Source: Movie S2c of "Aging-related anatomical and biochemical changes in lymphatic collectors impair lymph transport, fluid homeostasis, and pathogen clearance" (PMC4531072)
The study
The authors compare lymphatic collectors, the vessels that carry lymph to the draining lymph nodes, in adult and aged rats and mice, looking at structure, protein content, contraction, permeability and handling of injected microbes.

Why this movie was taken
It is one of the intravital two-photon time-lapses of a hind-limb collector, here in a 22-month-old (aged) C57BL/6J mouse. GFP-expressing Staphylococcus aureus (GFP under the agr promoter) and TRITC-dextran, a fluorescent tracer meant to show the lymphatic, were injected together in the footpad just before surgery and imaging; fat over the collector was dissected away. A single z position through the vessel centre was filmed at the highest frame rate. The microscope had filters for GFP, rhodamine and second harmonic (collagen). The colour key of this movie is not given, so whether red is TRITC-dextran or collagen signal, and what green and yellow each show, is unsure. One panel; printed clock 0 to about 35.7 s; scale bar 10 µm.

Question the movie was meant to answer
Where are the bacteria relative to the collector in an aged mouse, and how, if at all, do they move over time?

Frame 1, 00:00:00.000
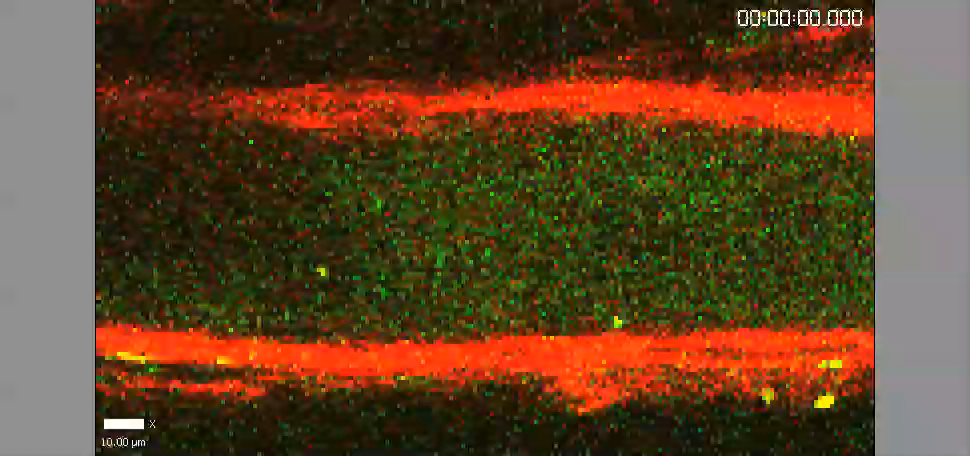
A lymphatic collector carries lymph from the foot toward its draining node: endothelium lines the lumen, and lymphatic muscle and a collagen-bearing matrix surround it. In healthy collectors, phasic muscle contractions and one-way valves propel lymph, while the endothelium and its glycocalyx limit leakage. Other work links ageing to weaker pumping and a leakier wall. This experiment asks whether S. aureus arriving from the footpad stays in the lymph stream of an aged collector or reaches the wall and surrounding tissue.

Here the collector is open, with a lumen roughly 50–55 µm across between two strongly signalling walls; no valve leaflets are evident. That wall signal could be collagen second harmonic or TRITC-dextran retained in the wall, and its band-like, partly layered look fits matrix but does not settle it. The lumen holds a faint, grainy haze, perhaps tracer or scattered fluorescence, too noisy to count as bacteria.

A few compact bright spots are probably bacteria or small clumps, since they look larger than a single coccus of about 1 µm, though autofluorescent cells are possible. One lies within the lumen, another beside the wall's inner face, and several within or along the outer side of the same wall. Their position suggests bacteria beyond the lumen, but one frame cannot show escape, flow or contraction.

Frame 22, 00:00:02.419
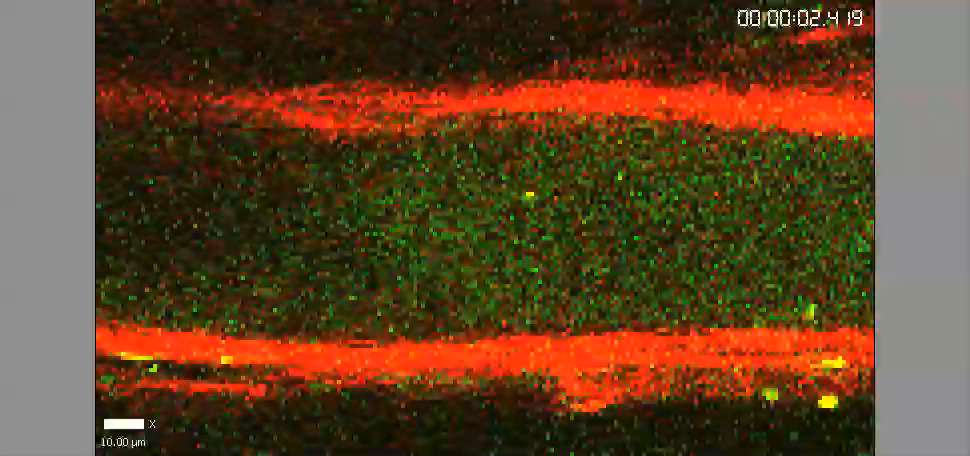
Lymph is flowing along this collector and carries particles, probably bacteria or small clumps, in layers that slow toward the wall, while the spots in and outside the wall stay put. One particle, 4–6 µm from the inner face of the wall with the outer spots, advances from frame to frame in one direction at roughly 55–70 µm/s. The particle first seen within the lumen, about 18–19 µm from the same wall, crosses about 130 µm in 0.69 s, or 190 µm/s. *S. aureus* has no flagella, so these steady runs are passive transport by the stream, and the gradient is what drag at the endothelium produces.

The spot first seen beside the inner wall is not fixed either: it creeps the same way at about 15 µm/s, hugging the inner face and covering some 35 µm by 2.4 s. It is probably carried in the slowest lymph or rolls along the endothelium, without firm attachment. The outer spots keep their places, fitting bacteria trapped in matrix or taken up by cells, although autofluorescent cells remain possible; none is seen crossing the wall.

The lumen stays about equally wide, so pumping here is not driving the flow; distant pumping or footpad injection pressure might. Near 1.2 s the wall spots briefly vanish and return, probably because breathing shifted the tissue out of focus.

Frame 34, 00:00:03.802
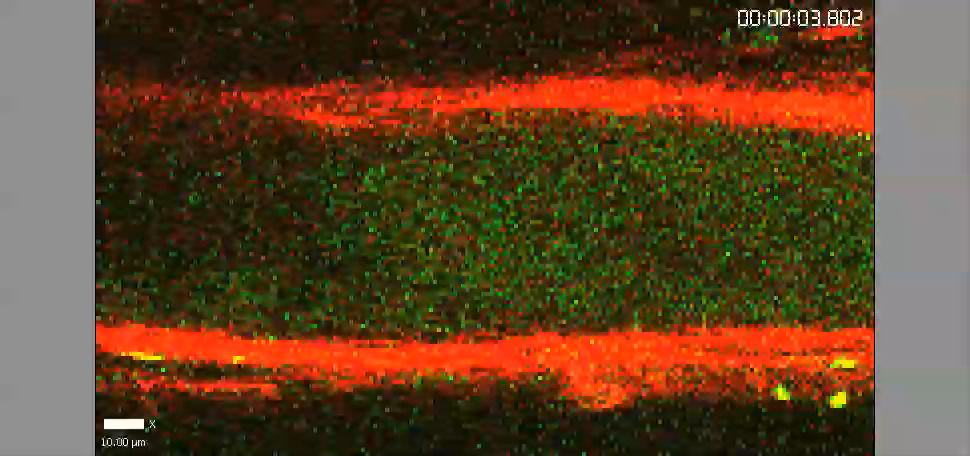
Lymph keeps its one-way, layered flow while the bacteria-like spots in and outside the wall ride with the tissue. A mid-stream particle about 19 µm from the wall opposite the outer spots can be followed from 2.42 to 2.76 s, covering about 77 µm at roughly 220 µm/s. The near-wall particle leaves the field by about 2.65 s, and the spot creeping along the inner face continues faintly at about 15–20 µm/s until near 3.1 s. No distinct particle clearly follows, so flow cannot be measured after that.

Around 3.3 s the vessel jerks and the wall-associated spots disappear. By about 3.6 s they are back, roughly 6 µm further along the vessel, and by 3.8 s they have recoiled to within about 3 µm of their earlier places. The bulge on the outer wall shifts with them and their spacing holds, so they are probably held in matrix or inside cells, though this does not show whether they are bacteria.

This second jerk, about 2 s after the first, strengthens the breathing explanation, although that is a slow rhythm for a mouse and would imply deep anaesthesia. Lymphatic muscle is an unlikely cause, since a contraction should narrow the lumen over a longer time, and it stays about 50 µm wide. No spot crosses the wall.

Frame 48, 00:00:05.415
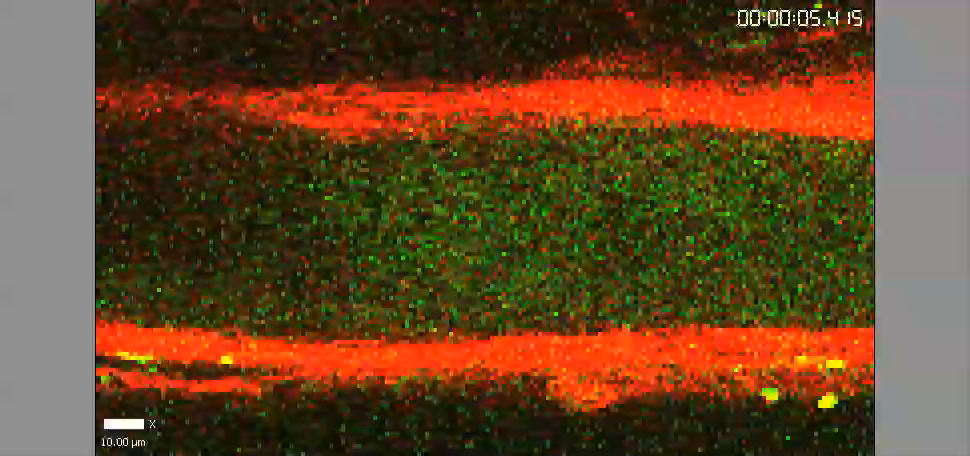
Lymph is still flowing, and it moves faster toward the middle of the collector than beside the wall. Two bright particles, probably single bacteria or small clumps, appear in turn about 15–20 µm in from one wall. If the sightings are correctly paired, the first advances about 110 µm along the lumen between 4.03 and 4.61 s, and the second follows the same path about a quarter of a second behind it. Both travel at roughly 190 µm/s, about three times the earlier near-wall particle. That difference is what laminar flow predicts, with drag at the endothelium slowing the outer layers. The lumen stays about 50–55 µm wide, so local contraction is still not driving this stream.

The spots in and outside the opposite wall finish their recoil by about 4.4 s, moving the last 3 µm together with the wall bulge, then hold their places. The aged collector thus carries mobile particles within its lumen while the wall-associated ones stay held in tissue. No spot is seen crossing between them, so when or where any escape occurred remains unknown.

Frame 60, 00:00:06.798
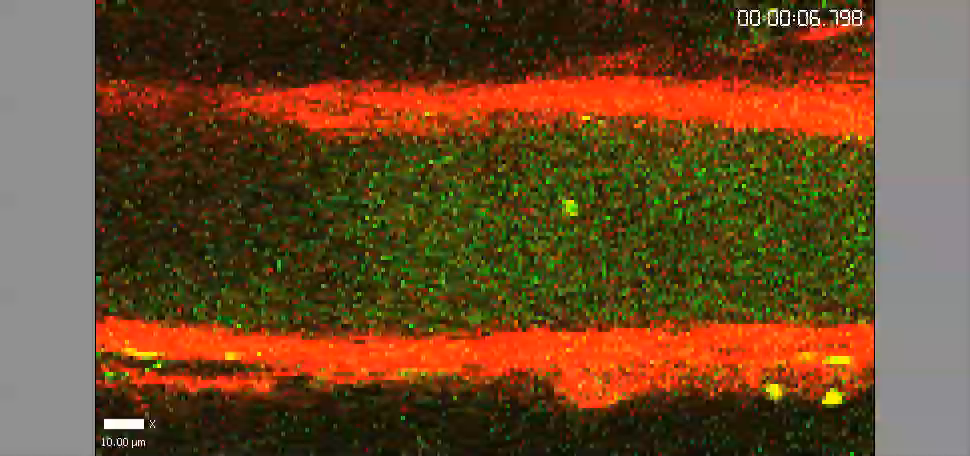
The tissue jerks a third time, carrying the spots in and outside the wall along with the collector. Around 6.1 s these spots and the wall bulge travel about 16–19 µm along the vessel together. They are within 4 µm of their starting places by 6.3 s and about 1 µm by the end. Spots that can now be seen through the excursion and return support the idea that they are held in matrix or cells. This jerk comes nearly 3 s after the last, so breathing remains likely, but the rhythm is less regular than it first seemed.

At the jerk the lumen briefly looks about 42–44 µm wide and new fibres appear outside the wall. Both recover within a quarter second, too fast for a likely muscle contraction, so the plane probably shifted. The luminal haze brightens by about a fifth between 5.2 and 5.9 s, but it does so along the whole vessel at once and the tissue outside brightens too, so changed illumination or detection is likelier than an arriving slug of tracer.

Lymph is still flowing: a bright particle, probably bacterial, about 20 µm into the lumen moves some 26 µm downstream between 6.68 and 6.80 s, or about 225 µm/s. A faint spot on that wall's inner face shifts with the tissue, perhaps an adherent bacterium. No crossing is seen.

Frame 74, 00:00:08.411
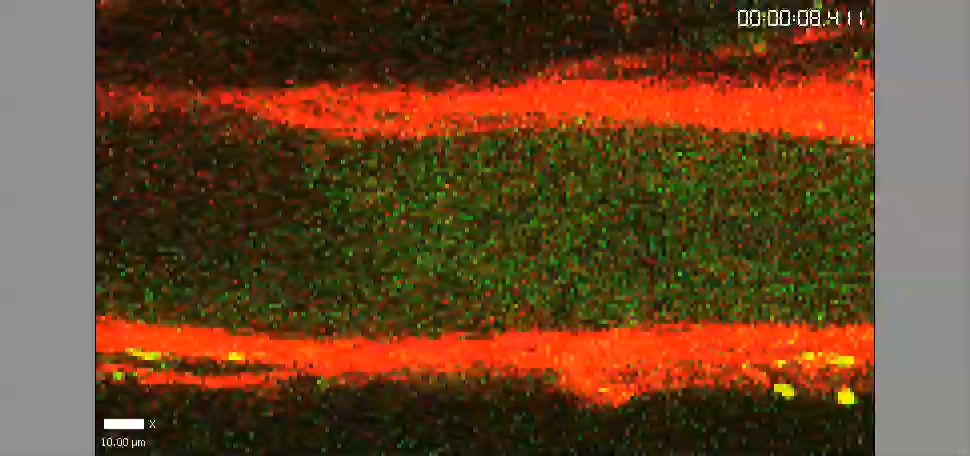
Lymph sweeps the bright mid-lumen particle downstream: it is seen again at 6.91 and 7.03 s, advancing about 30 µm between frames, or roughly 250–260 µm/s, before leaving the field. A fainter particle about 20 µm from the wall with the outer spots moves some 25 µm between 7.14 and 7.26 s, a tentative 215 µm/s. The stream is therefore running at its usual speed. No distinct particle follows until 8.41 s; particles, probably bacteria, seem to arrive sporadically, perhaps released unevenly from the footpad depot.

The spots in and outside the wall persist, easing back about another 1 µm until 8.18 s. This slow tail after a fast recoil suggests viscoelastic relaxation of the collector and its matrix. At 8.41 s a fourth jerk begins, carrying the spots roughly 3–5 µm the opposite way. The wall bulge moves with them, and the uneven shifts could arise if the tissue moved during the scan. This comes about 2.3 s after the last jerk, still compatible with slow, irregular breathing.

The lumen stays near 50 µm wide, with no sign of a contraction. The faint spot on the other wall's inner face is hard to follow here, leaving adhesion undecided. No spot is seen crossing the wall.

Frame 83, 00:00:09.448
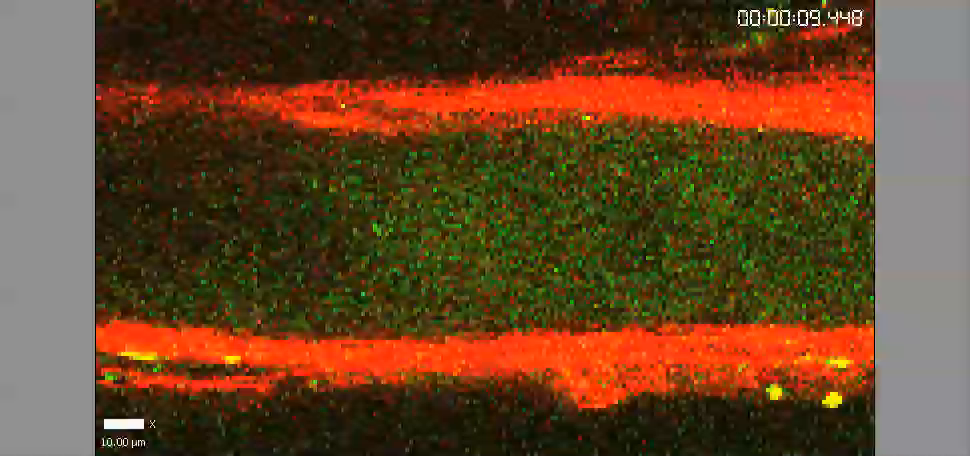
Lymph is running fastest along the mid-line of this aged collector, in a steady one-way stream. A bright particle, probably a bacterium or small clump, sits about 25 µm from either wall at 8.99, 9.10 and 9.22 s, advancing roughly 24 and 27 µm between sightings, or about 205–230 µm/s. At that speed it should have left the field by 9.45 s, and it is gone. Together with about 190 µm/s at 15–20 µm from a wall and 55–70 µm/s close to the endothelium, this fits a nearly parabolic laminar profile, if flow was similar at those times.

The jerk peaks near 8.5 s, when the wall-associated spots vanish and one wall end bends inward. They return by 8.76 s, then creep back about 4 µm with the wall, so tissue still holds them. The lumen returns to about 50 µm within a quarter second, arguing for plane shift over contraction. No spot crosses the wall.

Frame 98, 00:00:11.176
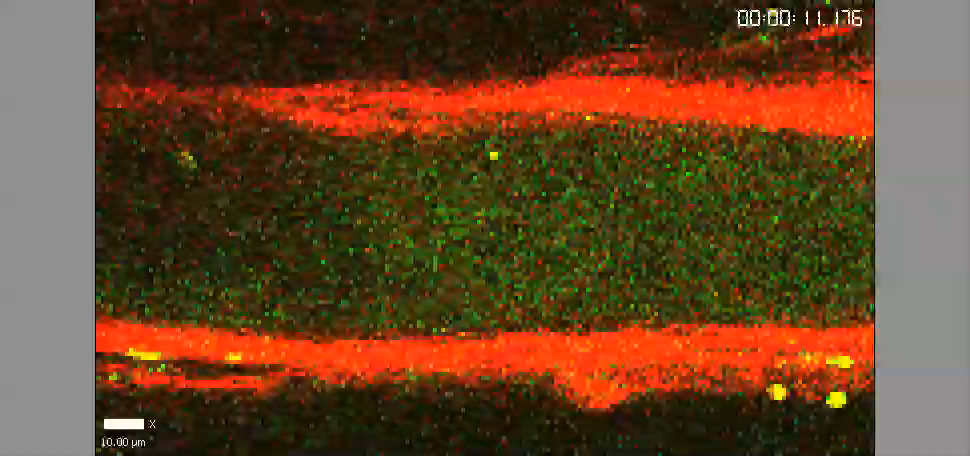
Lymph brings particles, probably single bacteria or small clumps, through both its fast core and its slower outer layer. A mid-stream particle covers about 56 µm between 9.56 and 9.79 s, or roughly 240 µm/s. After the next jerk another is seen in frame after frame 6–8 µm from the wall opposite the outer spots. It advances about 7 to 11 µm per frame from 10.83 to 11.18 s, reaching about 95 µm/s as the tissue's recoil fades. The earlier near-wall sightings from 10.37 s are probably the same particle, so the many sightings do not mean many arrivals. A second particle is visible upstream at 11.18 s, about 12 µm from that wall, but its path is unknown. None is shown adhering to the endothelium.

The fast core and slow edge, measured within 2 s of each other, fit laminar flow.

A fifth jerk, about 1.9 s after the last, carries the wall bulge roughly 24 µm along the vessel. The outer spots disappear, then return with the bulge and recoil to within about 1–1.5 µm of their earlier places by 11.18 s, so tissue still holds them. The lumen shows no sustained narrowing, and no spot crosses the wall.

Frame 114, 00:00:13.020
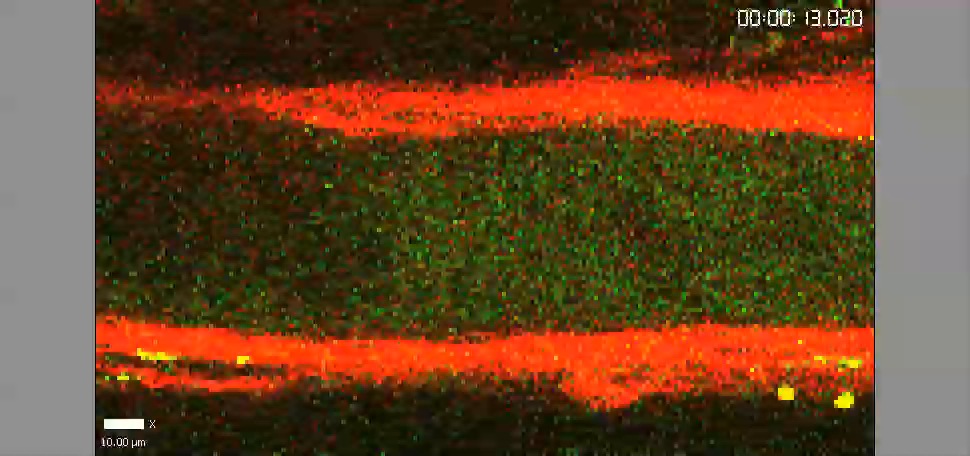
Lymph now gives its clearest flow reading in this collector, from particles (probably bacteria) at different depths travelling together. The particle about 7 µm from one wall at 11.18 s stays 6–7 µm from the endothelium and advances at about 100 µm/s until it nears the field edge at 12.10 s. A brighter particle or clump, about 22 µm in, covers some 54 µm between 11.52 and 11.75 s, or roughly 235 µm/s. A third, about 16 µm from the other wall, crosses some 100 µm between 11.98 and 12.56 s at about 180 µm/s. Seen almost simultaneously, the three speeds rank by distance from the wall and support a parabolic laminar profile without assuming constant flow.

A faint spot at the first wall's inner face stays nearly fixed from 11.18 to 12.44 s, but is indistinct by 13.02 s, so adhesion remains only a possibility.

The outer spots creep back about 1.5 µm, vanish in a sixth jerk near 12.7 s, and return about 3–4 µm further along, still held by tissue. The apparent narrowing to about 40 µm recovers within 0.35 s, again favouring a plane shift. No spot crosses the wall.

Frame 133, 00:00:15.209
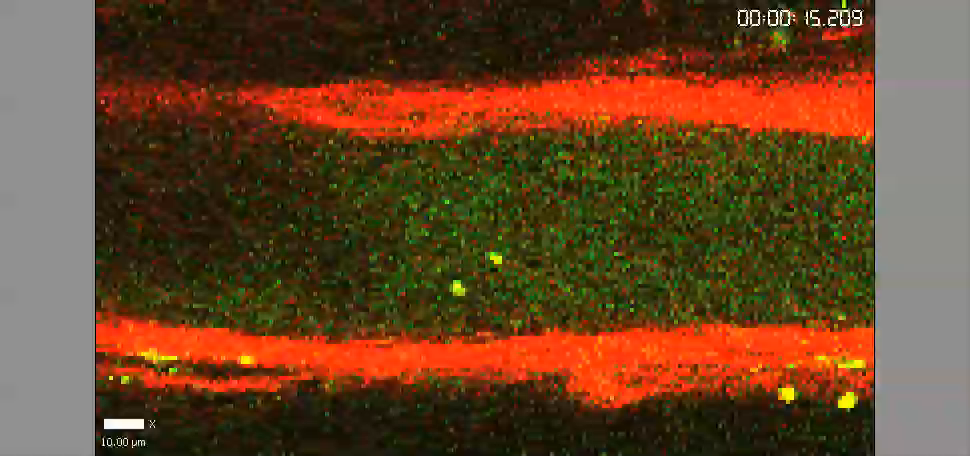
Lymph again brings particles, probably bacteria, through the collector in a brief burst. None is distinct at 13.37 or 13.71 s. Then one, 5–7 µm inside the wall that holds the outer spots, moves at only about 40 µm/s from 14.06 to 14.40 s. A mid-stream particle next covers about 48 µm between 14.52 and 14.75 s, or roughly 210 µm/s; its larger step by 14.86 s is inflated by a tissue jerk that has begun. The near-wall particle seen at 14.86 s may be the earlier one, moved partly by that jerk. A pair then appears about 12 and 18 µm from the same wall by 15.21 s, probably new arrivals. The fast core and slow edge fit laminar flow, and the spacing of arrivals fits uneven release from the footpad depot.

A speck on the inner face of the wall with the outer spots, near its downstream end, is visible in most frames from about 14.1 s. It stays in place at rest and returns with the wall after the jerk, so it may be an adherent bacterium, though wall autofluorescence is possible.

The outer spots creep back about 3 µm by 14.5 s, vanish in this seventh jerk, and return about 3–4 µm further along, nearly where they were at 13.02 s, supporting elastic tethering. The lumen remains near 50 µm wide, and no spot crosses the wall.

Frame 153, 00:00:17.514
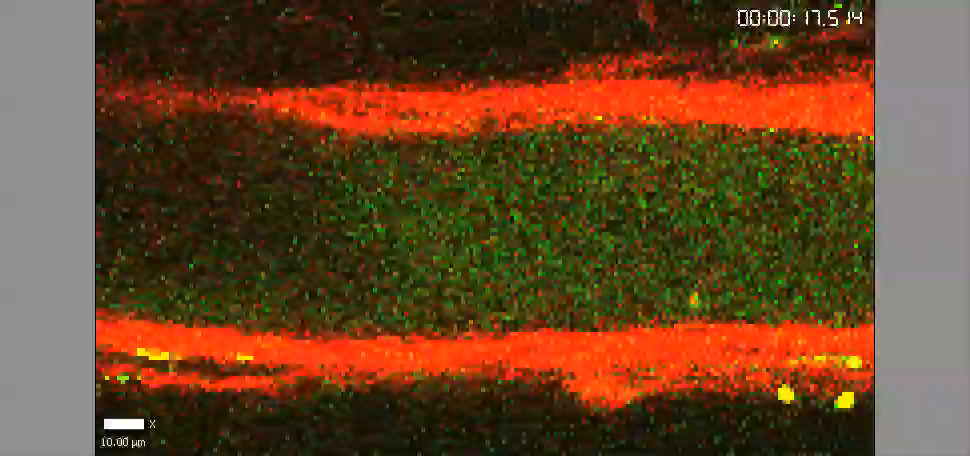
Lymph pulls apart two particles, probably bacteria, that began side by side, showing the shear within this collector. The pair last seen about 12 and 18 µm from the wall holding the outer spots moves downstream by 15.56 s. The deeper one travels about 72 µm (roughly 210 µm/s) and its neighbour about 50 µm (145 µm/s), so their lengthwise separation grows from about 10 to 31 µm. This confirms the pair is in the stream and supports laminar flow.

After a lull, a single particle 5–7 µm from the same wall can be followed from 16.59 to 16.94 s, advancing steadily at about 75 µm/s. A jerk near 17.17 s throws it forward with the tissue and back, but its net progress to 17.51 s is about 80 µm/s. The slow outer layer thus carries on through the jerk.

The outer spots creep back about 3.5 µm, vanish in this jerk, which moves the wall bulge about 26 µm, and return almost to their 15.21 s positions, still tethered. A faint spot on the opposite wall's inner edge rides with the tissue, reviving possible adhesion, though wall autofluorescence would look similar. The lumen's dip to about 40 µm recovers within 0.35 s, and no spot crosses the wall.

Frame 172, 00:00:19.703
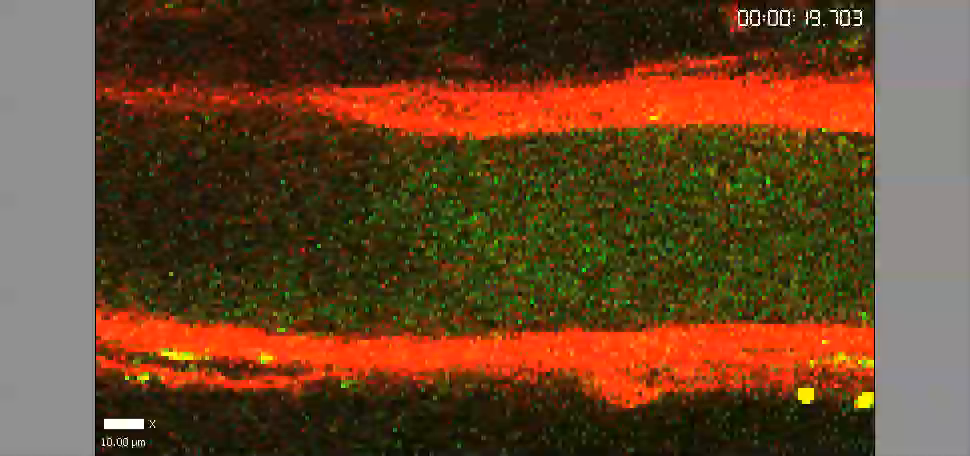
Tissue keeps hold of the wall-associated spots through another breathing-like movement, while the lymph stream enters a lull. The near-wall particle seen at 17.51 s advances about 24 µm by 17.74 s, roughly 100 µm/s, and is gone by 17.86 s. No particle can be followed along the lumen afterwards, so flow can be neither measured nor ruled out.

A speck 1–2 µm inside the wall beside the outer spots keeps its place through the rest period, from about 18.4 to 19.4 s, then rides forward with the wall at the jerk. Passing lymph does not move it, so it is probably held at the endothelium, as an adherent bacterium would be, though autofluorescence is possible.

The outer spots creep back about 3 µm, mostly by 18.2 s, hold still, then are carried about 8 µm forward with the wall bulge at 19.70 s. The opposite wall shifts further, roughly 14 µm from 17.51 s against 5–6 µm, probably because the tissue moved during the scan. The spot on that wall moves with it and now lies slightly within its signal, favouring retention in the wall over free transport. The lumen stays near 50 µm wide, without contraction, and no spot crosses the wall.

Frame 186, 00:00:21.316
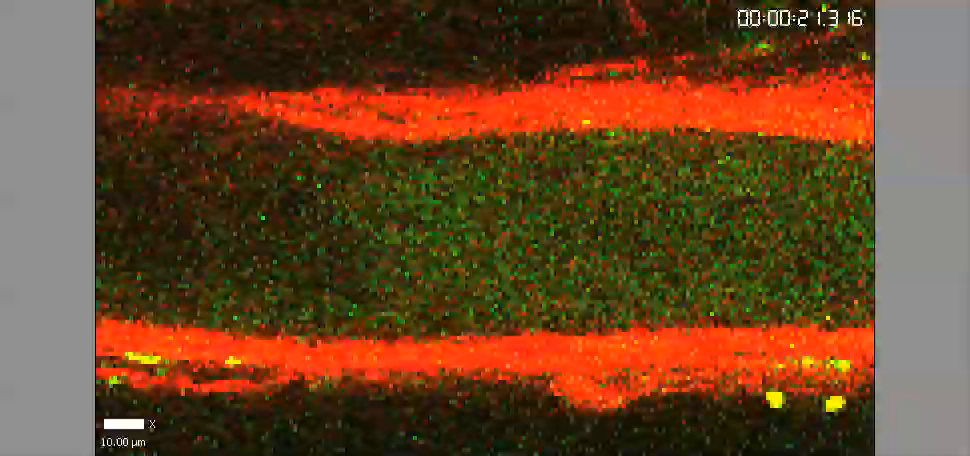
The tissue around this collector springs back from the latest breathing-like jerk and returns the wall-associated spots almost to their pre-jerk places, supporting elastic tethering. The outer spots and wall bulge recoil together by about 7.5–8 µm, more than half of it in the first quarter second, then slow to a creep of about 1 µm per second or less. The speck on that wall's inner face recoils with them and stays visible, so it too is held by the wall.

The opposite wall recoils about 17 µm, most of it in that first quarter second. Afterwards both walls move by a similar 3 µm, so their earlier mismatch was probably scan timing, not a lasting difference in stretch. The spot in the opposite wall stays within its signal throughout, strengthening retention there, although autofluorescence remains possible.

The lumen stays near 50 µm wide, with no contraction, and no distinct particle appears in it. The delivery lull thus continues: either few bacteria are arriving from the footpad or flow has slowed, and without particles these cannot be told apart. No spot crosses the wall.

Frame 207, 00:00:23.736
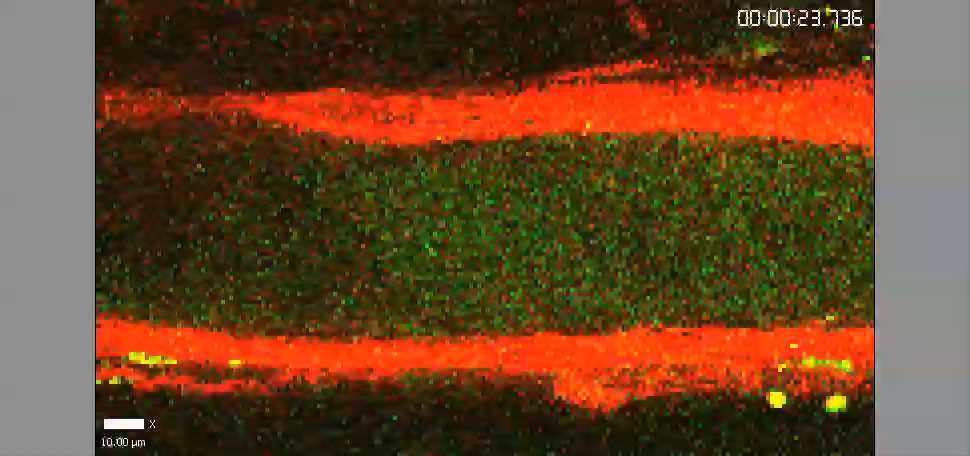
Lymph flows at much its earlier speed as particles, probably bacteria, reach the collector again. That makes sparse delivery from the footpad the likelier cause of the lull, though a temporary slowing cannot be excluded. One particle appears near mid-stream at 22.58 s and two at 22.93 s, about 20–24 µm from the wall opposite the outer spots. If paired correctly, both advance about 70 µm by 23.28 s, or roughly 200–210 µm/s. Their spacing changes only from about 31 to 34 µm, as expected near the mid-line, where shear is weak. Both are gone by 23.74 s, consistent with being swept on.

A jerk near 22.1 s hides the outer spots, which return almost 3 µm further along and creep back to within about 0.5 µm of their starting places. The opposite wall's spot also returns, so both sets remain tissue-held. The lumen's dip to about 39 µm recovers within half a second as surrounding fibres disappear again, favouring plane shift over contraction. No spot crosses the wall.

